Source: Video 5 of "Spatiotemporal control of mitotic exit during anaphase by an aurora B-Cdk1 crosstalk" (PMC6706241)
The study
The authors film dividing Drosophila, human and mouse cells and use drugs, RNAi and mutant proteins to test what Cyclin B1, its kinase partner Cdk1 and the kinase Aurora B do late in mitosis.

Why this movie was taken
It shows a cultured Drosophila S2 cell treated with the proteasome inhibitor MG132 (20 µM), which blocks protein degradation by the proteasome. In this type of experiment, metaphase cells were chosen without drug and MG132 was added after the first round of imaging. The cell stably expresses Cyclin B1-GFP (white) and mCherry-α-tubulin (green, microtubules); SiR-DNA (magenta) labels DNA. Left panel: merged colours. Right panel: one channel in inverted greyscale (dark = more signal), probably Cyclin B1-GFP, though the caption does not say so. Spinning-disc confocal, 1 µm z-steps, one time point every 5 min. The printed clock is h:min and runs from 00:00 to 09:00. No scale bar. Neighbouring cells are partly in view.

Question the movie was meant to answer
When the proteasome is inhibited in a dividing cell, what happens over time to the chromosomes, the spindle and the Cyclin B1 signal?

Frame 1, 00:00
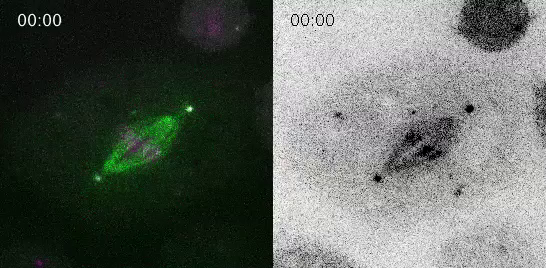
This S2 cell is in metaphase, with its chromosomes held at the middle of a bipolar spindle and Cyclin B1 still present. Tubulin outlines a fusiform spindle with one bright focus beyond each end, probably the centrosomes, set slightly apart from the main microtubule mass. DNA sits around the equator. The greyscale channel, probably Cyclin B1-GFP, marks both pole foci strongly, the spindle more weakly, and dense patches near the chromosomes that could be kinetochores or chromatin; this resolution does not separate them. A fainter signal fills the surrounding cytoplasm.

Cyclin B1 activates Cdk1, whose phosphorylations keep chromosomes condensed and the spindle assembled. Normally, once kinetochores are properly attached and the checkpoint is satisfied, APC/C-Cdc20 ubiquitinates Cyclin B1 and securin. The proteasome then destroys both, so separase can cut cohesin, sister chromatids part, Cdk1 activity falls and the cell exits mitosis.

MG132 blocks the destruction step while leaving ubiquitination possible, so its effect should depend on timing. A cell blocked before destruction starts should keep Cyclin B1, securin and joined sisters. A cell already past that point could part its sisters and then be unable to destroy the Cyclin B1 it still holds. If the drug was added after the first round, this frame is the untreated baseline; a single time point cannot show whether Cyclin B1 has begun to fall.

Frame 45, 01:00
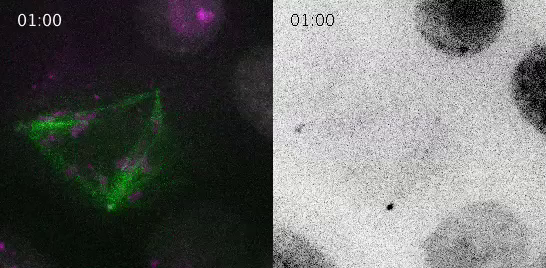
The cell enters anaphase and then fails to leave mitosis. Cyclin B1 drops first: by 00:10 the cytoplasm is paler and two chromosome-associated patches stand out, and these fade by 00:20. Over the spindle region about 40% of the starting signal is left as the sisters part at 00:20. It keeps falling through anaphase to about a sixth by 00:50, then levels off. Bleaching alone fits poorly, because a bright neighbour hardly changes. APC/C-driven destruction was therefore probably under way before MG132 fully took hold, and the drug then spared a remainder. An untreated cell in another movie of this study falls to background a few minutes into anaphase.

Between 00:15 and 00:25 the plate splits almost at once into two comparable groups, and the centrosomes move about 45% further apart by 00:35. This points to separase cutting cohesin. Cohesion fatigue, in which spindle pulling tears sisters apart during a long metaphase arrest, is uncoordinated and leaves some pairs joined (PMC3149067). From 00:40 the half-spindles swing out of line, and a third apex forms without a Cyclin B1 focus, so it is probably acentrosomal.

At 01:00 the chromosomes remain compact and scattered, microtubules still form spindle-like bundles and no furrow shows. Cdk1 bound to the spared Cyclin B1 probably holds this anaphase-like state; Cyclin B1 persists at the centrosomes, though one focus has weakened.

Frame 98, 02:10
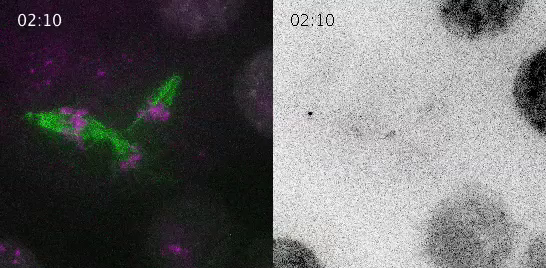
The cell stays in a mitosis-like state and partly reverses its anaphase while reorganising its spindle. Between 01:00 and 01:55 the scattered chromosomes gather into compact clusters, increasingly at the broad ends of microtubule fans, away from their apices. Chromokinesins pushing on chromosome arms probably cause this; single sisters, lacking a partner pulled the opposite way, would be especially prone to it.

By 02:10 the triangle has opened: one bent microtubule array carries two chromosome clusters, while a third cluster occupies a nearly separate half-spindle. That half-spindle grows from the apex without a Cyclin B1 focus, probably held together by minus-end motors such as Ncd and dynein.

General Cyclin B1 stays near the low level reached in anaphase instead of falling on to background, with faint signal on the spindle. Centrosomal foci weaken around 01:30, but one is sharp again at 02:10, so movement through focus may explain the dips.

No furrow, midzone bundle or decondensed nuclei appear. This fits an anaphase stalled by MG132, in which retained Cyclin B1-Cdk1 keeps kinetochores, chromokinesins and spindle assembly working as in early mitosis. In another S2 cell of this study, stalled in the same way, a Cdk1 inhibitor brings on mitotic exit within about ten minutes.

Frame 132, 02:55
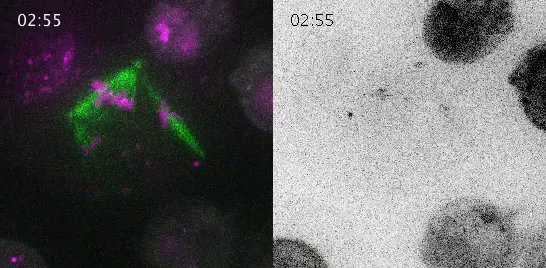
The cell rebuilds a more compact bipolar spindle without reuniting all its chromosomes. Between 02:15 and 02:25 the bent array folds up, bringing two DNA clusters side by side between opposing microtubule fans. Cyclin B1 foci mark both of its poles, so this is probably the centrosomal spindle, and the return of the second focus supports the view that its earlier dips reflected movement through focus. The third cluster remains between the acentrosomal apex and a thin microtubule bundle reaching one centrosomal pole.

This resembles metaphase, but alignment does not show that sisters are rejoined. Single chromatids could be held midway by merotelic attachments (one kinetochore bound to both poles) and by chromokinesin pushing. The balance is imperfect: a small DNA piece appears beyond the other pole by 02:40, and microtubules reach it by 02:55.

Faint Cyclin B1 lies near the main cluster, possibly at kinetochores, with no general recovery. Continued compaction and spindle assembly still suggest a mitotic state, though Cdk1 activity is not measured.

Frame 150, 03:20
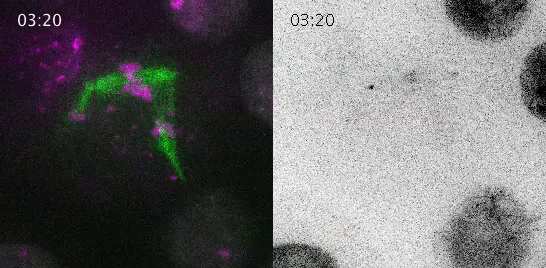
The cell keeps its mitotic spindle and joins its separate microtubule arrays into a chain. The main cluster stays between the two centrosomal poles and lies more squarely across that spindle. The third cluster's half-spindle bends outward until 03:15, then swings into line by 03:20 as the bundle linking it to the nearest centrosomal pole thickens. That cluster now sits between the shared pole and the acentrosomal apex, in effect a second small spindle. Crosslinking motors and microtubule growth around chromatin or kinetochores probably strengthen the bridge.

Beyond the other pole, the small DNA piece stays at the end of a bundle that becomes denser by 03:10. This would fit a chromosome or chromatid attached to only one pole and pushed outward.

Cyclin B1 shows no general recovery, but it is not gone: roughly a quarter of the starting signal remains over the spindle region, with a faint patch at the main cluster and pole foci that fluctuate, probably with focus. Protected from the proteasome, this remainder could keep enough Cdk1 active to hold chromosomes compact and microtubules robust. Cyclin A- or Cyclin B3-Cdk1, also spared by MG132, or reduced phosphatase activity could contribute; nothing here separates them.

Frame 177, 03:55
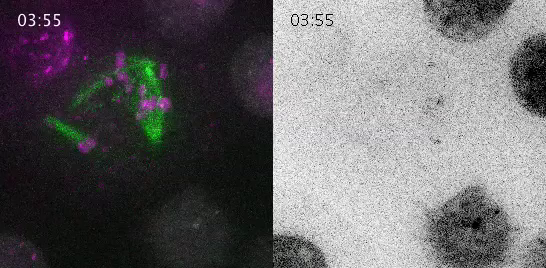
The cell cannot hold its spindle chain together, and it builds another spindle around stray chromosomes. The bridge to the third cluster thins from 03:25 and is gone by 03:35, so my view that it was strengthening did not hold. That cluster now sits on a free half-spindle, which keeps its tapered shape without a visible Cyclin B1 focus; minus-end motors probably suffice to focus it.

Beyond the opposite centrosomal pole, more DNA pieces join the outlying one from 03:30, perhaps from the main plate or another focal plane. A thin bundle beyond them grows into a fan by 03:50. Microtubules nucleated near chromatin or kinetochores, amplified by augmin and sorted by motors, could create this acentrosomal pole.

The main spindle and detached array turn in the same direction, so the whole cell may be rolling. By 03:55 the main cluster has loosened, suggesting unstable attachments. Cyclin B1 remains faint at both centrosomal poles and the main cluster, yet the chromosomes stay compact and microtubule assembly remains mitotic.

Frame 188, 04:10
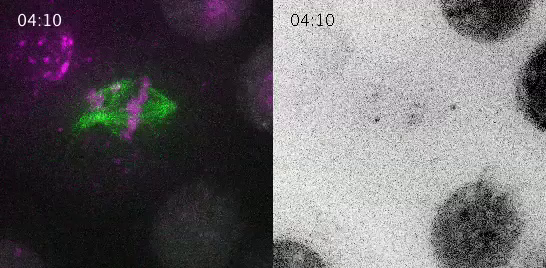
The cell pulls its scattered microtubule arrays back together and gathers most of its visible chromosomes into one long plate. By 04:00 the stray DNA lies in a string leading to the main cluster, and the acentrosomal fan seen at 03:55 is no longer distinct. By 04:05 the plate spans the spindle, with the third cluster's half-spindle rejoined to one side. By 04:10 that cluster sits off the plate, near one pole, beneath an arching bundle. Kinesin-5 and Ncd crosslinking probably zip the arrays together, while chromokinesins and kinetochore fibres move DNA toward the midzone, although rolling of the whole cell may exaggerate the apparent alignment.

Cyclin B1 foci lie at opposite ends of the main spindle, one slightly inside the microtubule tip, so the centrosomes still organise its axis. Faint Cyclin B1 marks the plate and perhaps the third cluster, consistent with retention at kinetochores, but the cytoplasm does not recover. This plate again resembles metaphase, yet it forms after anaphase and cannot show rejoined sisters; repeated rebuilding argues that mitotic activity persists.

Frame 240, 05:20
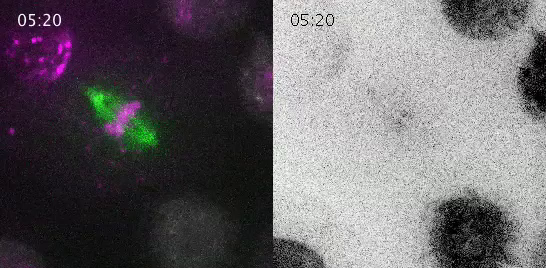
The cell consolidates its arrays into one bipolar spindle and keeps its chromosomes gathered at the middle for about an hour. By 04:20 the third cluster is no longer distinct near the pole and its half-spindle has merged with the main one; it has probably joined the plate, though overlap in the projection could hide it. The spindle is now little more than half as long as the elongated anaphase array of 00:35. DNA pieces beside the plate come and go until about 05:15, then a shorter, thicker plate remains. Pole-focusing motors and microtubule crosslinkers probably zip the arrays together, while the whole spindle slowly turns.

So steady an alignment suggests better-balanced kinetochore forces. Most sisters had parted in the earlier anaphase, so single chromatids are probably held midway by merotelic attachments and chromokinesin pushing; a few pairs may never have separated.

Cyclin B1 stays faint at the plate and flickers at the poles, at roughly a fifth to a quarter of its starting level, without general recovery, while neighbouring cells remain bright. Mitotic organisation therefore continues on a small retained pool, and no furrow or decondensation appears.

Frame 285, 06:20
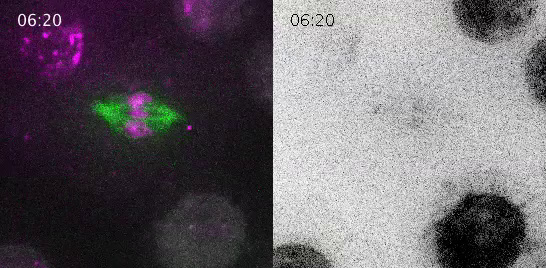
The cell holds its chromosomes at the spindle equator for another hour, so the plate has now lasted about two hours. The spindle keeps turning slowly, but its pole-to-pole length barely changes and no chromosome group heads for a pole, which argues against a renewed anaphase and suggests that the forces on the chromosomes are roughly balanced.

The main change is within the plate. From about 06:05 it divides along its width into lumps, three by 06:20, with microtubule bundles running between them. The chromosomes may be clustering around separate kinetochore fibres or bundles that bridge the half-spindles, although rotation could simply expose gaps that were already there.

A compact DNA dot appears beside one pole at 05:35, wanders well away from it by 05:55 and is close again at 06:00–06:20. With no visible microtubules reaching it, it behaves like a free fragment or material outside the cell.

Faint Cyclin B1 remains at the plate and intermittently at one pole, without recovery. Compact chromosomes and a robust spindle thus still persist, probably on the small pool of Cyclin B1 that escaped destruction.

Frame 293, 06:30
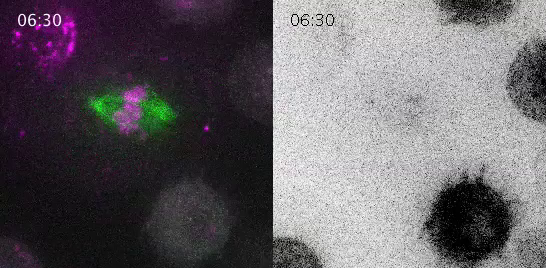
The cell still holds its chromosomes at the spindle equator, but they shift within the plate. The lumps separated at 06:20 draw closer into a nearly continuous, staggered mass, with the lower group displaced slightly toward one pole. Small imbalances between kinetochore fibres could produce this, though spindle rotation could also change how the lumps overlap. The gaps were therefore not the start of a lasting split, and nearly unchanged pole-to-pole length gives no sign of anaphase.

The compact DNA dot moves away from the nearby pole between 06:25 and 06:30 while the spindle stays in place. This favours a free fragment or material outside the cell over a chromosome tethered by microtubules.

Faint Cyclin B1 persists at the plate and near one pole, without recovery. A bright neighbour changes its thin surface protrusions, probably filopodia filled with cytoplasmic Cyclin B1-GFP, so it remains active and the reporter is still readily detectable there.

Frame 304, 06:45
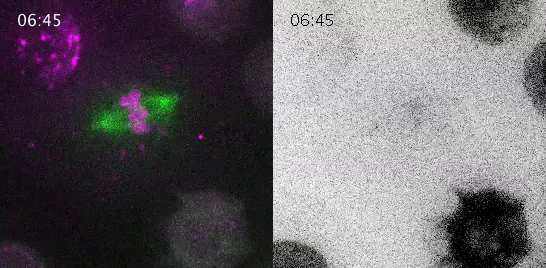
The cell tightens its chromosome plate again, so the uneven stagger at 06:30 was temporary. By 06:40 the DNA forms a narrow, straight bar across the spindle. By 06:45 the spindle has tilted and the plate has turned with it, its lumps slightly stepped but still midway between the poles. Kinetochore fibres and chromokinesins probably keep correcting small force imbalances, though a changing view of a rolling spindle could also make the plate look thinner.

At 06:35 and 06:40 a thin microtubule bundle branches sideways from one pole toward small, faint DNA pieces beside the spindle; it is no longer distinct at 06:45, while some pieces remain. Stray chromosomes may be capturing or nucleating microtubules there, so not all DNA need be in the plate. The compact dot shifts erratically relative to that pole, as a free fragment would.

Cyclin B1 stays faint at the plate, and one polar focus sharpens at 06:40 then fades, with no general recovery. The mitotic state continues without anaphase.

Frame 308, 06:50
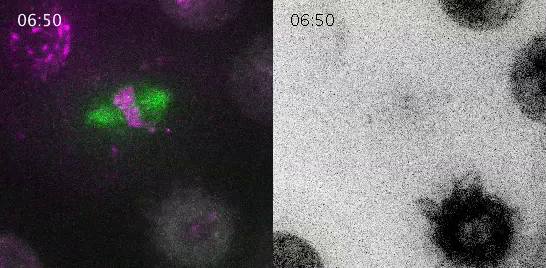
The cell keeps its chromosomes at the spindle equator: the plate's lumps close into a nearly continuous oblique bar, again without anaphase. The half-spindles look rounder and blunter, perhaps because pole focusing has loosened slightly, although a small tilt of the spindle could also foreshorten its ends. One frame cannot tell these apart.

A short trail of DNA pieces now leads from one end of the plate toward a compact dot. If this is the dot seen earlier, it has come closer to the spindle by more than the shift shared by all cells in the field. It could be a stray chromosome fragment inside the cell, but no microtubules visibly reach it.

Cyclin B1 remains barely detectable near the plate, without recovery. The bright neighbour extends broader protrusions, and Cyclin B1 is paler over its DNA, consistent with an interphase cell excluding it from the nucleus. The contrast reinforces how little Cyclin B1 accompanies this cell's persistent mitotic organisation.

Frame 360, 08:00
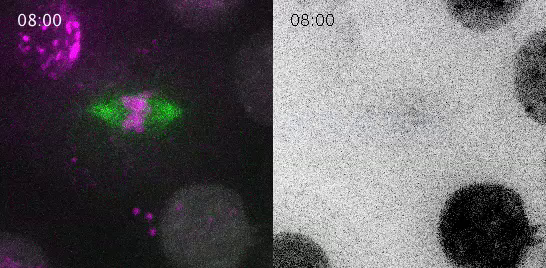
The cell keeps its bipolar spindle and central chromosomes for another 70 minutes, without anaphase or furrowing. Both half-spindles taper sharply again by 07:00, so the blunt ends at 06:50 probably reflected tilt or a brief loss of pole focusing. The plate repeatedly rearranges into lumps but stays midway between the poles, as expected if balanced kinetochore and chromokinesin forces keep correcting small shifts. Faint Cyclin B1 remains around the plate, with a possible polar focus at 07:10 and no recovery.

The bright neighbour changes shape: between 07:10 and 07:35 it withdraws its protrusions and rounds, and its pale nuclear area becomes hard to make out. No condensed chromosomes or spindle appear, and its signal is near the top of the display range, so this is better explained by looser attachment or a nucleus moving out of focus than by Cyclin B1 entering the nucleus at mitotic entry.

The DNA trail from the plate is gone by 07:00, and three compact dots beside the neighbour at 08:00 make extracellular debris more likely for the earlier wandering dot.

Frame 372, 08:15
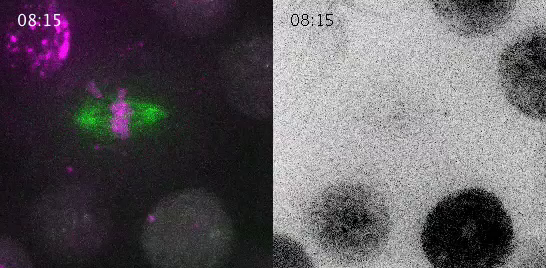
The cell still holds most of its chromosomes at the equator, but the plate now appears to lose a piece. Two DNA projections stick out from one end of the plate by 08:10. By 08:15 the main plate is a narrow bar, and a rod-shaped piece lies apart from it, beside one half-spindle. A chromosome or chromatid may have lost balanced attachment and been pulled poleward, although its position outside the dense microtubules could also reflect ejection or a rotating view. The spindle length barely changes and the rest of the DNA stays put, so this is not a new anaphase.

Cyclin B1 remains faint around the plate. Small foci appear near both poles at 08:05 and just beyond one at 08:15, consistent with centrosomes still capping the spindle, without general recovery.

The bright neighbour briefly re-extends a thin protrusion, then retracts it, and its centre again looks slightly paler, as expected of an interphase cell. Another Cyclin B1-positive cell drifts into view beside it.

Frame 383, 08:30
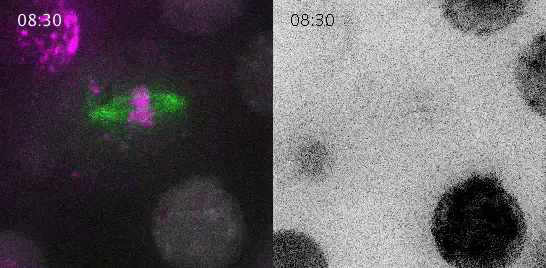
The cell carries the detached DNA piece toward one pole while the main plate stays at the equator. The piece first swings close to the end of the plate at 08:20, then moves outward until it lies beside the pole at 08:30. By 08:25 a thin strand of microtubules branches from that half-spindle toward it, and the strand is still there at 08:30. This favours a chromosome or chromatid attached mainly to one pole, with dynein or shortening kinetochore microtubules probably drawing it in. Rolling of the spindle could still exaggerate the movement.

The plate resolves into two slightly offset lumps and pole-to-pole length hardly changes, so only this piece moves poleward, with no general anaphase. Faint Cyclin B1 remains near the plate without recovery, so spindle function and chromosome compaction still continue on a small retained pool.

The Cyclin B1-positive cell that drifted in shifts, disappears and partly returns within 15 minutes, so it is probably loosely attached and moving through focus rather than losing and remaking Cyclin B1.

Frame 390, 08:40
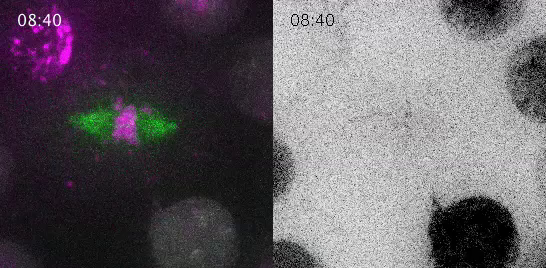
The cell brings the detached DNA piece back from the pole toward the plate. It lies beside the middle of the half-spindle at 08:35, with the thin microtubule strand still beside it, and next to one end of the plate at 08:40, when the strand is no longer distinct. A chromosome or chromatid attached to one pole could return like this if CENP-meta (the fly CENP-E motor) walked its kinetochore along neighbouring fibres, or if chromokinesins pushed its arms outward. Spindle rolling may contribute, and a five-minute interval does not prove it is the same piece. A second, smaller DNA piece now shows beside the other half-spindle, so more than one chromosome or chromatid is loosely held at this end of the plate.

Both half-spindles now taper evenly. The spindle looks slightly longer, but the plate does not split, so tilting into the focal plane is likelier than anaphase.

Cyclin B1 remains faint, with a small spot near the plate and a thin trace along one half-spindle, and no general recovery. The bright neighbour extends a thin protrusion again, so it remains active.

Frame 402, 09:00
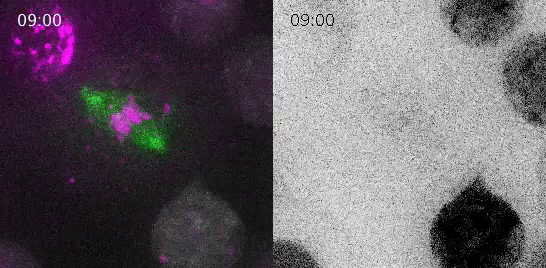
The cell ends the nine hours still in a mitosis-like state, with a bipolar spindle but a less orderly plate. The spindle turns obliquely while keeping both poles, and by 08:55 the central DNA is an irregular, spiky cluster. Chromosome arms or whole chromatids are probably being pulled unevenly, though rotation also exposes a new view. A DNA piece lies over the half-spindle opposite the one that held the earlier detached piece at 08:45 and outside it by 08:55. It is probably the second piece seen at 08:40, not the returning one. A faint microtubule strand runs toward it from the nearby pole at 08:55 and is no longer distinct at 09:00, which fits attachment to one pole only or ejection of its arms.

Cyclin B1 leaves a faint haze near the DNA and brief spots near both poles at 08:55. About a sixth of the starting signal still lies over the spindle region, so the level has barely changed since the early fall. MG132 came too late here to preserve metaphase or most Cyclin B1, but it probably preserved this remainder. The lack of recovery suggests low synthesis during mitosis or an incomplete block. Compact DNA and no furrow show that mitotic exit is still blocked more than eight hours after anaphase began, as expected if the remaining Cyclin B1 keeps Cdk1 active, although Cdk1 activity and sister cohesion were never measured.

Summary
Cyclin B1-Cdk1 maintains mitosis; normally, the proteasome destroys Cyclin B1 and securin, allowing sister separation and exit. At 00:00 this cell was in metaphase, with Cyclin B1 at the spindle poles, spindle and chromosomes. Cyclin B1 was falling by 00:10. About 40% remained over the spindle region when the chromosomes split into two comparable groups at 00:20–00:25; the signal kept falling until about 00:50, then held at roughly a sixth to a quarter of its start. The spindle elongated, but exit stalled: chromosomes stayed compact and no furrow formed. From 00:40 the half-spindles splayed and an extra apex formed without a Cyclin B1 focus. Spindles were repeatedly remodelled (03:20, 03:55), probably by minus-end motors, microtubule crosslinkers and microtubule growth near chromosomes. The arrays merged around 04:10–04:20, and one short bipolar spindle then held a central plate. That plate lasted to about 08:00, shifting internally; later a DNA piece moved to a pole and apparently back, and a second piece left the other side. At 09:00 the plate was irregular but the spindle remained bipolar, and Cyclin B1 had not recovered.

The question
With MG132, this cell entered anaphase but could not finish it. Cyclin B1 fell early and then stopped falling, leaving a faint pool near chromosomes and intermittently at poles (compare 00:00, 03:20 and 09:00). Chromosomes separated together, scattered and later regrouped; the spindle became multipolar, then bipolar again (06:20). No exit was visible in nine hours. The synchronous split argues for separase-driven anaphase over cohesion fatigue, which is uncoordinated (PMC3149067). A stable bright neighbour argues against bleaching during the early fall. In the study's other movies, an untreated S2 cell loses Cyclin B1 to background within minutes of anaphase, and a Cdk1 inhibitor makes another anaphase-arrested S2 cell exit within about ten minutes. Together these suggest that Cyclin B1 destruction must continue through anaphase to switch Cdk1 off. This movie cannot show when, or how fully, the proteasome was blocked; it has no Cdk1 readout, and one cell cannot establish the typical response.

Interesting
1. A small retained pool of Cyclin B1 accompanied over eight hours of arrest after anaphase. It could be enough to keep Cdk1 active, but MG132 also spares Cyclin A, Cyclin B3 and other substrates. The persistence is clear; which substrate matters is not shown here. Test by depleting each cyclin or adding non-degradable versions, with a Cdk1 activity sensor.

2. The cell rebuilt one spindle from several arrays, including an apex without a Cyclin B1 focus. This suggests acentrosomal pole formation and motor-driven merging. I am confident of the merging, moderately of the missing centrosome. Test with a centriole marker and by depleting Ncd or augmin.

3. Anaphase partly reversed: chromosomes that had separated re-formed a central plate, as in another MG132-arrested S2 cell of this study. Merotelic single chromatids and chromokinesin pushing may balance them there. Re-formation is clear in projection; how many sisters stayed paired is unknown. Label centromeres (CID) and cohesin (Rad21) to count paired and single kinetochores. A kinetochore marker would also show whether the faint Cyclin B1 at the plate is a locally retained pool.

